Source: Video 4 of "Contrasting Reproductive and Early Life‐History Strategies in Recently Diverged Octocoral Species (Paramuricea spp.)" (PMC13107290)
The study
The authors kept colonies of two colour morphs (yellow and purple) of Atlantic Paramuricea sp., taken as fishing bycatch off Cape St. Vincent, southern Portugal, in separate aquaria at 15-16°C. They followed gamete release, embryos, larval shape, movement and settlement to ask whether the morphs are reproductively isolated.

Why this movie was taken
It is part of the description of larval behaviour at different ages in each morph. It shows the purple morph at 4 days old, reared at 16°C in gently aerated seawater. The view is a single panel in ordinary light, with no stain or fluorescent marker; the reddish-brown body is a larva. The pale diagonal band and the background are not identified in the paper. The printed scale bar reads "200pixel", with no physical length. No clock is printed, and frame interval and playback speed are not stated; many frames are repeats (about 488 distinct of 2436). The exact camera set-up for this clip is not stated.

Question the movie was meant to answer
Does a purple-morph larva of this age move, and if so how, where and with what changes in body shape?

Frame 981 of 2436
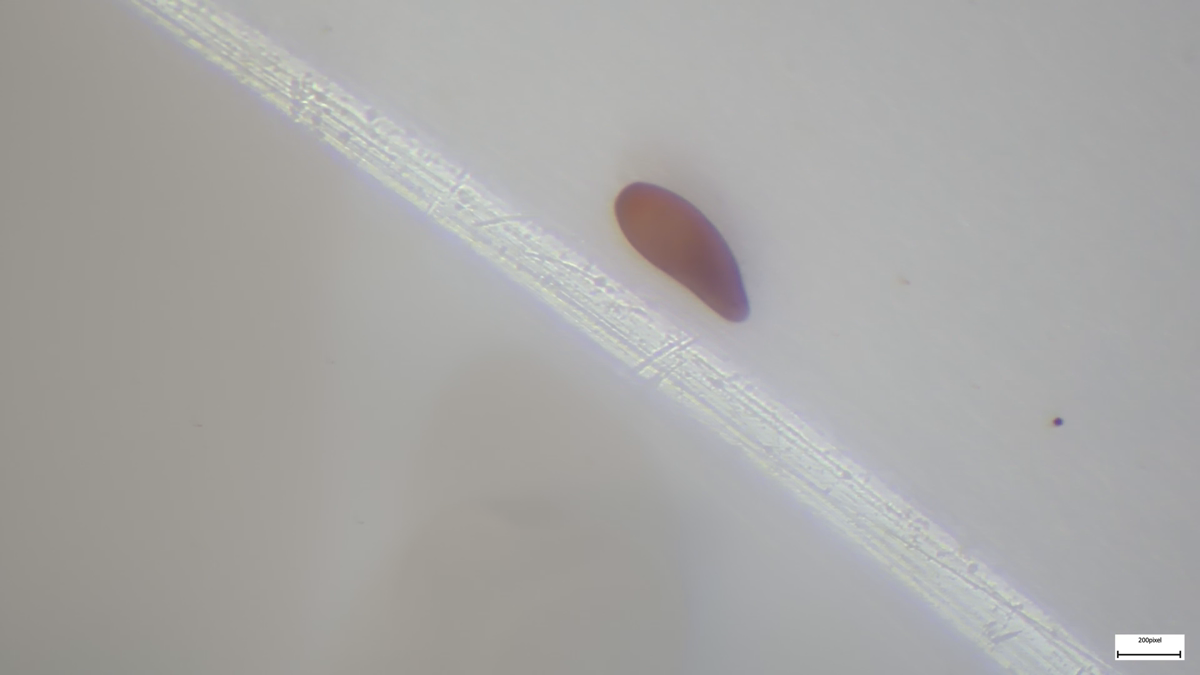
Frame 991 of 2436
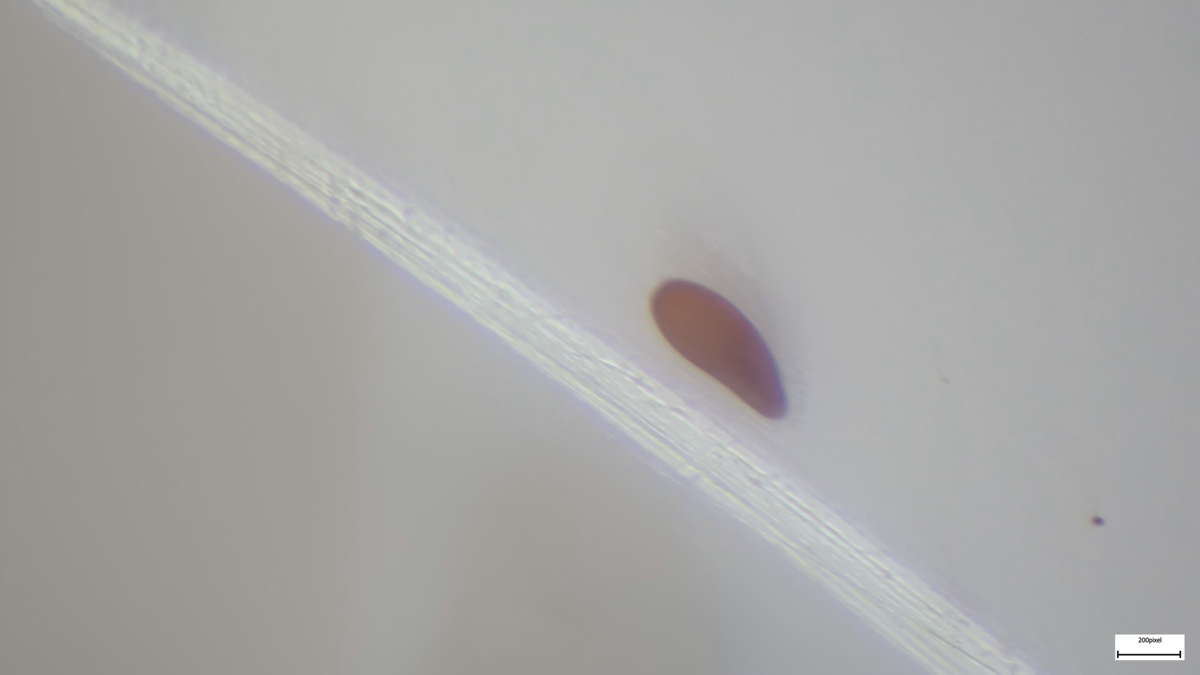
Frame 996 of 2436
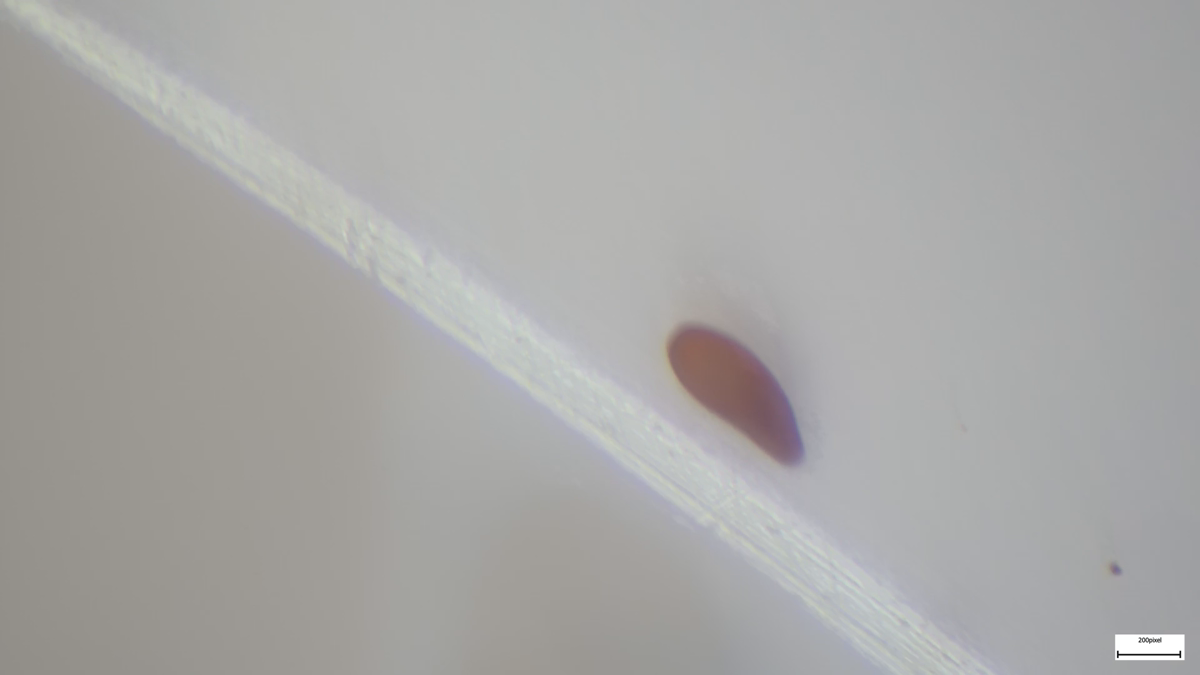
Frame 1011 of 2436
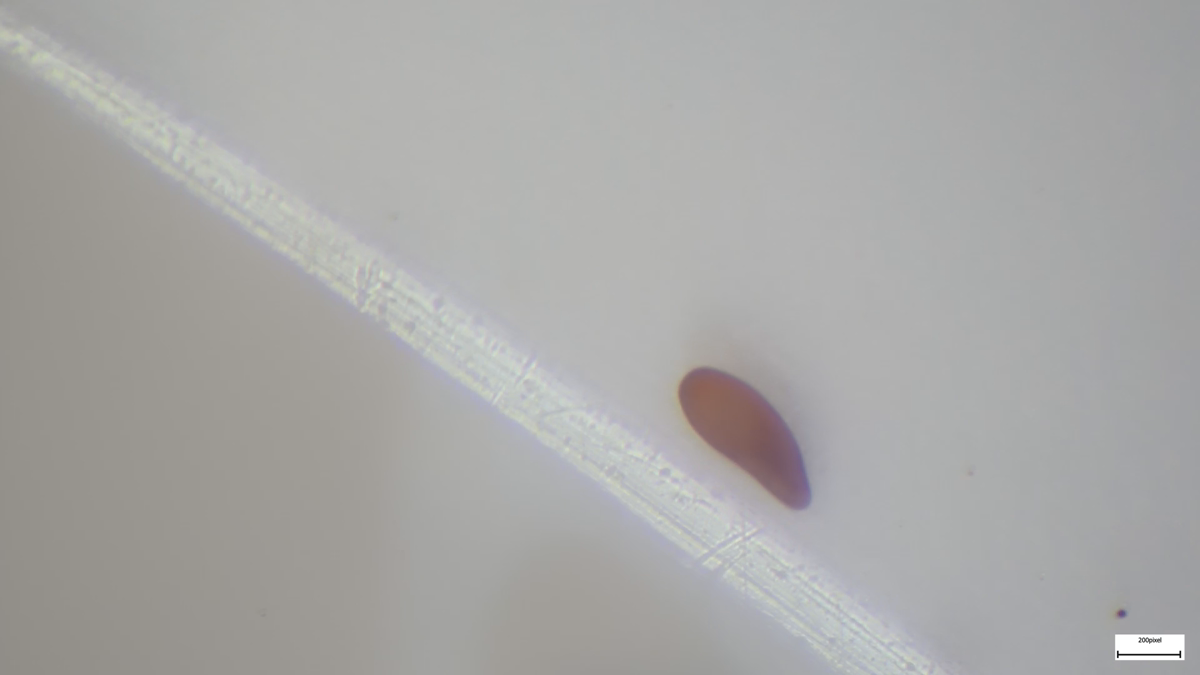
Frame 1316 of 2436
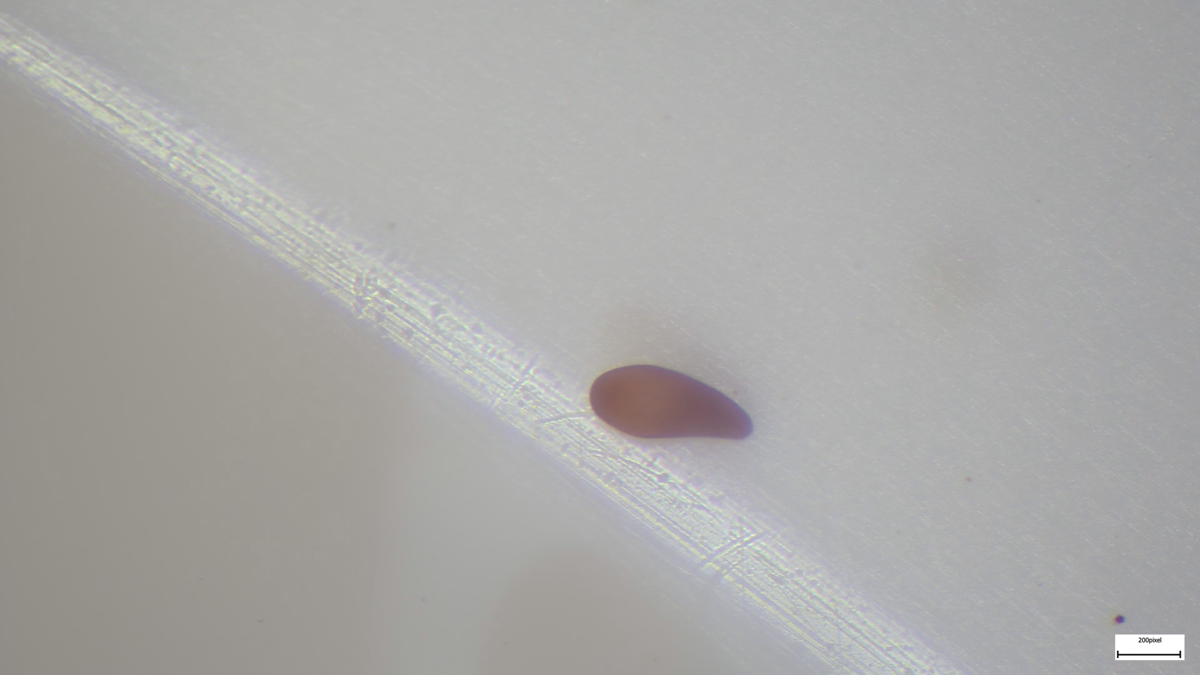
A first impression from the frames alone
The bend sits at different places along the body in different bouts, so a rigid curved body that simply rolls may not explain it. My earlier summary favoured slow rolling of a fixed bend. The contact sheets weaken that. Around frames 1114-1253 and 1531-1611 the hollow lies mainly in the narrow half, close to the tip. By 2366-2436 it is centred nearer mid-body, and the broad half itself curves, giving the strongest bend of the movie. A rigid body rolling about its long axis should show one bend whose apparent depth changes but whose axial position stays put. A shifting bend position, with the slight shortening and widening noted near the end, suggests local contraction of the body wall, possibly on top of rolling. Contractile epithelial cells are known in cnidarian planulae; their action here is inferred.

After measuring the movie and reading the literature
Crawling coral larva rolls slowly, then bends more
One four-day-old purple Paramuricea larva near the bottom rolls about one and a half turns with its curved body keeping its bend at the same place, so the reported shift of the bend is not there, although in the last frames the bend itself probably deepens by about a fifth.

What could not be tested comes first: there is no clock, no second view and no way to tell active contraction from contact with the dish. Everything rests on one larva and one final event.

The first reader thought the bend moves along the body, so a rigid curved animal rolling could not explain the film. The position claim fails. In the three bouts named, the hollow is centred at 0.67, 0.67 and 0.65 of body length and curvature peaks at 0.73-0.74. One midline shape holds 98% of the variation. The hollow sits nearer the tip (0.70-0.80) only in shallow phases, which the rigid rolling model also fits. Shifts under about 0.03 body length could be missed.

The larva does roll. Surface marks sweep one way at all four body positions checked. Roll read from them, ignoring the outline, predicts bend to frame 2240 with R2 0.993, but only after fitting a scale of 1.40; unscaled it is 0.36. The scale is stable when each extreme is left out, and a separate outline model gives a similar total, about 580 against 566 degrees. A flat flexing body fits worse overall (0.47 against 0.36 px).

The end is less certain. The last frames are more bent than any earlier extreme: 4.9 against 3.1-3.7 px. With each extreme held out in turn, the model needs bend gains of 1.10, 0.93 and 0.99 for the earlier three and 1.17, rising to 1.21, for the last; error there drops from 0.71 to 0.26 px. Texture gives ratios of 1.07, 1.02, 1.13 and 1.31. So a late deepening in place is likely, yet only about 10-20% clear of the model's own error, and early frames over the same darker background also read high. Texture motion slows meanwhile. The first reader's 'local contraction on top of rolling' is thus partly supported as a late deepening; contraction itself is inferred.

The paper says day-4 purple larvae only crawl, dates rotation to the start of upward swimming and plots 0% rotating on days 3-7. Slow rolling in this day-4 larva (1 of 1) is the more useful by-product. Movie 5 shows it too (99.5% of 183 pairs), but that larva's length/width of 4-6 exceeds any mean in Fig. 9, so it is probably older and cannot count as a day-4 repeat. A related octocoral already shows slight bottom rotation, and other planulae contract by muscle. The decisive test is a timed, two-camera film with a dye spot, continued past the final bend.

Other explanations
1) The bend moves along the body (first reader). Against: positions agree within 0.015; shift about 0 once gain is free. For: with gain fixed, a shift of 0.06-0.07 lowers the final error from 0.75 to 0.60 px, but gain does better (0.29 px). About 5%.
2) Rigid roll and pitch explain everything. For: fit to all frames leaves 0.48 px at the last frame; early gain 1.10 shows the model error. Against: held-out final frames leave 0.71 px and need gain 1.21; texture ratio 1.31. About 25%.
3) Flat flexing with no roll. Against: one-way texture sweep, poorer fit. For: it fits the last frames a little better (0.27 against 0.48 px), as expected if bend grows there. Under 3%.
4) Focus, threshold or background artefact. For: mask about 1 px larger over the darker lower left both early and late (dr +1.1), where gain also reads high (early 1.10); refocusing near 2150-2220. Against: excess present at all 5 thresholds for frame 2436; refocused frame 2241 has gain 1.02. About 12%, overlapping with 2.
5) Passive bending by contact with the pale band or dish. The tip lies over the band at the end. Not tested; cannot be excluded.

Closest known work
Nearest: PMC8340903 (opened, passages): Dentomuricea planulae at the bottom show 'slight rotational and unidirectional movements'. Same: slow bottom rotation in an octocoral. Left as new: a measured slow roll with a fixed bend in one day-4 purple Paramuricea larva, and one probable in-place bend deepening.
PMC13107290 (source, opened): rotation of older purple larvae, shape change in yellow; not these.
PMC13499137 (opened, passages): Nematostella planulae change length/width by nerve-controlled muscle; no one-sided bend in passages read.
PMC13245902 (opened, passages): Acropora planulae shorten on light dimming; different stimulus, no one-sided bend.
PMC7581755 (opened, passages): P. clavata larvae crawl; no rotation or bending in passages read.

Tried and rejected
First colour segmentation missed the purple rim; replaced. Rigid fit without edge offset gave 0.48 px, with it 0.36 px. Texture filters with heavy smoothing and no static-pattern removal read near-zero motion, and 70-frame lags failed in the fast phase 1300-1570; short lags were used. Movie 5 width rises as length falls (r = -0.92, frames 1-745 at fixed zoom), which pitch alone would not give and which hints at contraction there; not pursued. Movie 3 (yellow, 12 days) shows one larva that stays bent alike in the 8 frames viewed; not measured. Turning follows bend sign (r = 0.73), but 1.5 cycles of one larva are too few to claim steering. Handedness of roll is not claimed because the optical path is unstated.

